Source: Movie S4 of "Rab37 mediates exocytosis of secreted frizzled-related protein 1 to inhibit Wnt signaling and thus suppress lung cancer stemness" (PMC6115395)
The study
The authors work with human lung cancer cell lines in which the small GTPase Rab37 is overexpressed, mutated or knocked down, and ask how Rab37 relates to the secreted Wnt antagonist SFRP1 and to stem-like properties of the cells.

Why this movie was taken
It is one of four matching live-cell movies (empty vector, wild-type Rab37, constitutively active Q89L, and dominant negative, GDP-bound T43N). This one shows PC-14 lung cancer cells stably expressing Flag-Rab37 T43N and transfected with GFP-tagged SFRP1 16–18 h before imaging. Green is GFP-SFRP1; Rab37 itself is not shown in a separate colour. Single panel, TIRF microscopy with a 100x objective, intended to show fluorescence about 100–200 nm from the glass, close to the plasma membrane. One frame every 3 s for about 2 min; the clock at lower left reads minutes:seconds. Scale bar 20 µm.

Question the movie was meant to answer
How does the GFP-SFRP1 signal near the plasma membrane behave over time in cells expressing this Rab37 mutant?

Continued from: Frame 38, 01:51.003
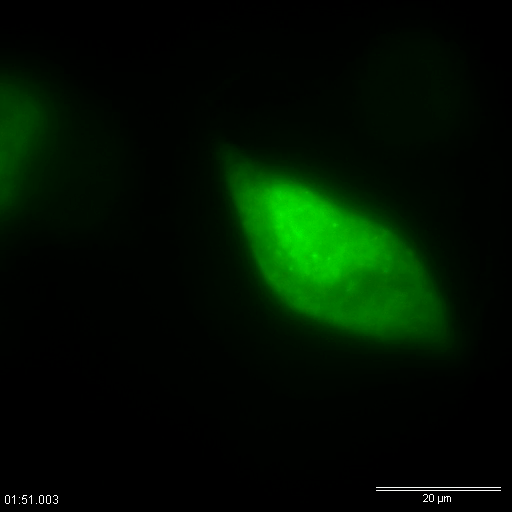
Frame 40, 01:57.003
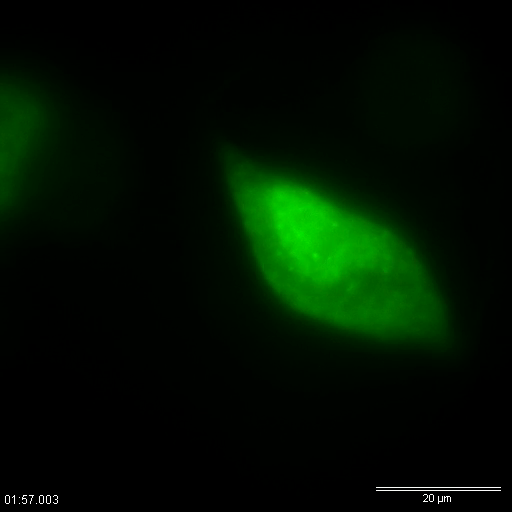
The cell reaches 117 s with no visible transport or release of GFP-SFRP1, although its carriers no longer look as they did at the start. The brightest punctum persists within 0.1 µm of its place at 111 s. The border punctum, partly back at 111 and 114 s, falls again to about 40% of its early contrast, and the upper-margin and inner faint outer ones weaken with it, without a flash or halo. Meanwhile the corner spot below the far shoulder and the hazy patch below the pool sharpen, and the pool dims by about 3%. The same combination accompanied the dip at 108 s, so a small focus shift or tilt across the cell explains it better than simultaneous fusion.

Across nearly two minutes, no carrier ran to the tapered ends, and the lower group crept together by about 0.5 µm. The border punctum's decline is lasting and could include slow cargo loss. The persistence of the rest suits cargo stalled without active Rab37, but also endosomes or aggregates. Fusion faster than 3 s could be missed, and only the matching movies can link this behaviour to T43N.

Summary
SFRP1 normally passes through the ER and Golgi and leaves in vesicles that fuse with the plasma membrane; active Rabs recruit the effectors for transport and tethering (PMC7818423). T43N stays GDP-bound and probably also sequesters exchange factors. Throughout the 117 s, this PC-14 cell holds most GFP-SFRP1 in a diffuse pool, with a few puncta near its edges. The main puncta persist without directed runs. They creep together, mostly after 45 s: the lower group by about 0.5 µm, the upper-margin punctum by about 0.3 µm. This unequal shift suits slight cell creep or deformation better than pure stage drift. Several puncta dim and return in place (18–21 s, 51–57 s). One does not: the second-brightest, at the pool's border, brightens briefly at 15 s, then declines to about half its early contrast or less, without a halo or change in width. Two faint spots on the opposite side strengthen, clearly by 90 s. The pool falls by only about 3%, against frame-to-frame swings of about 2%; the neighbouring cell does not dim, so bleaching is not established.

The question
GFP-SFRP1 in this cell is largely static: the puncta are few, persistent and non-directed, and no release is resolved. About 80% of clear puncta sites are still occupied 60 s later. The same measure gives about 60% in the vector cell, 27% with wild-type Rab37 and 11% with Q89L. All three matching movies show bright spots that appear anew or move away, and this one shows none of comparable strength. This supports less carrier turnover with T43N, and fits earlier work in which T43N lowered secretion of another Rab37 cargo, CHI3L1, in T cells and macrophages (PMC8690922). It is one cell per condition, however, and the vector cell also has long-lived puncta, so fixed puncta are not unique to T43N. This cell is hazier than the well-spread wild-type cell, so much of its signal may come from beyond the TIRF layer, and faint or sub-3 s events could be missed. The movie does not show where carriers stall, nor exclude endosomes or aggregates.

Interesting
1. The border punctum fades by half while the brightest one beside it loses only about 15%. Slow cargo loss, bleaching or a local change in depth could explain it. Confidence is high for the fading and low for its cause. Faster dual-angle TIRF with a pH-sensitive SFRP1 tag would separate release from movement in depth.

2. Faint spots near the far shoulder strengthen as the border punctum weakens, and the cell margin beside them brightens while the opposite margin darkens. A small tilt, or creep of the cell across the field, explains the pattern more simply than cargo arriving, and their exact onset is uncertain because the stored video refreshes at 90 s. Confidence is moderate. Focus lock and a membrane marker would test it.

3. Diffuse GFP-SFRP1 extends into the tapered ends, which contain almost no puncta, and the pool's fine texture also changes little in two minutes. It could be ER-retained cargo, or cytosolic protein that never entered the secretory route. Confidence is high for the distribution and low for its cause. ER and Golgi markers, FRAP, protease protection and blots for cleaved GFP would separate these.

